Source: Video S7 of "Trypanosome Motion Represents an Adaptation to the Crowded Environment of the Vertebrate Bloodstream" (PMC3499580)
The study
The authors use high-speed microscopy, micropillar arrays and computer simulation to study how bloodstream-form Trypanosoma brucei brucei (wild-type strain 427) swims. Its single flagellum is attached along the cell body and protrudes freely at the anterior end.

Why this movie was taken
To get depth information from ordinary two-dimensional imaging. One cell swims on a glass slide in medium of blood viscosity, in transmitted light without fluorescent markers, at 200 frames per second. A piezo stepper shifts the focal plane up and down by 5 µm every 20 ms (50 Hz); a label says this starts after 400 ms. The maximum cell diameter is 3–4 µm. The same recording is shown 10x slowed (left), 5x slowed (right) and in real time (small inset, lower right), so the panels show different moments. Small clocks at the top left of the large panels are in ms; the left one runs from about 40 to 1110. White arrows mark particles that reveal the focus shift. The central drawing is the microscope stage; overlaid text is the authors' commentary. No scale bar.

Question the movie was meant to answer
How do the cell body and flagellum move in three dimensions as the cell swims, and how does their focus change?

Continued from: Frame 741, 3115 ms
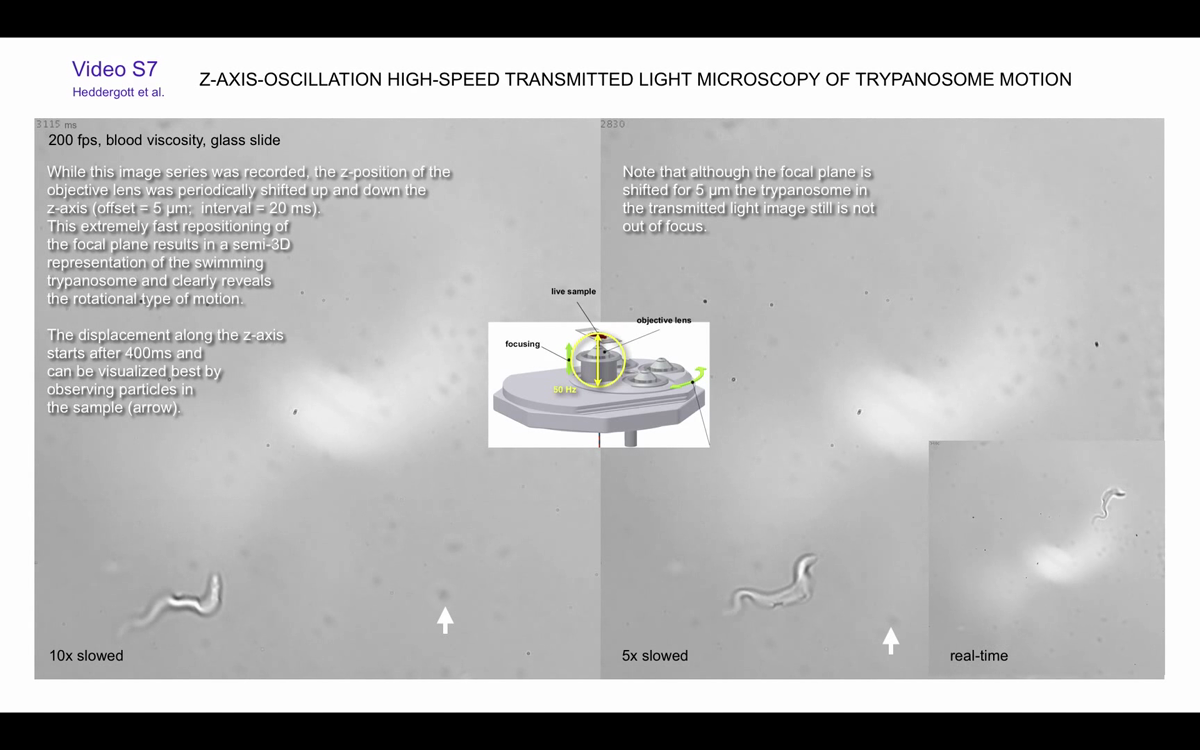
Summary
The trypanosome swims with its slender anterior end leading, driven by one continuously beating flagellum. From other work, dynein bends the axoneme and the attached flagellum passes that bending to the elastic cell body. Bends travel from tip toward posterior throughout, including before refocusing begins, at roughly 0.3 cell length per 40 ms, and their sideways motion fades near mid-cell. Each beat lasts about 65–70 ms, near 15 per second, within the roughly 15–20 per second known for *T. brucei* [PMC6737910]. A beat gains only about 0.1 cell length, as expected where drag prevents coasting. The cell covers roughly 4.3 lengths between 40 and 3115 ms, a fairly steady 1.4 lengths per second.

A slower change of posture underlies the beat. The cell alternates between a J, with the posterior upright, and an arch that curves the other way. Arches begin near 405, 1050, 1710, 2400 and 3170 ms, and the J returns near 730, 1345, 2020 and 2690 ms, so one cycle averages about 680 ms. Sideways beating shrinks to a minimum about every 345 ms, twice per cycle. A bent cell with a roughly flat beat, rolling once in about 680 ms or ten beats, would probably show both rhythms. Other bloodstream cells average about 2.7 turns and 20 beats per second [PMC12136433], so this one seems slow on both counts.

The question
Largely answered for the pattern of motion, not for true depth. The flagellum beats quickly from the tip while the whole cell probably rolls about ten times more slowly, turning its bend and its beat alternately face-on and edge-on. The fixed-focus change from J to arch, and the beat's near disappearance near 355 ms, show that the cell itself changes. Different parts occupy different depths: the anterior and posterior exchange clarity at 1360–1500 ms, the neck fades near 2395–2460 ms, and the tip is blurred beside a sharp posterior at 3050 ms. The rear half turns from mostly dark-centred to mostly bright-centred after about 2500 ms, so the cell probably drifts in depth. On the clock, marker particles pass through focus about every 62 ms rather than the labelled 20 ms. This is close to one beat, so contrast that changes at the beat's rhythm may come from refocusing; shape changes are safer evidence. Actual depths, handedness and a reconstructed three-dimensional shape remain unresolved. In a published model the cell turns counterclockwise seen along its swimming direction [PMC4288712].

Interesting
1. The cycle is fairly regular but its two halves become unequal: the J lasts about 200 ms near 735–940 ms but over 400 ms from 2690 to 3155 ms, while the later arches shorten to about 200 ms or less until 2580 ms. Drag from nearby glass, a tilting axis or active bending could cause this. Confidence is high for the inequality, low for the cause. Tracking a marked flagellum in three dimensions, near and far from glass, would test it.

2. The thick posterior folds sharply (about 1455 and 1780 ms), so its microtubule corset may be more flexible than its thickness suggests. Projection could exaggerate the fold, so confidence is low to moderate. Volumetric imaging of labelled membrane and microtubules would measure true curvature; micropipette bending would measure stiffness.

3. The cell keeps going forward for three seconds with only gentle course changes and no visible tumble or reversal. Rolling may average out one-sided bends, while sustained tip-to-base beating prevents turning back; in insect-stage cells, straighter swimming goes with faster rolling [PMC5308837]. Confidence is high for the persistence, moderate for the mechanism. Tracking many cells, including mutants with altered wave direction, would test whether course changes follow wave reversals or interrupted rolling.

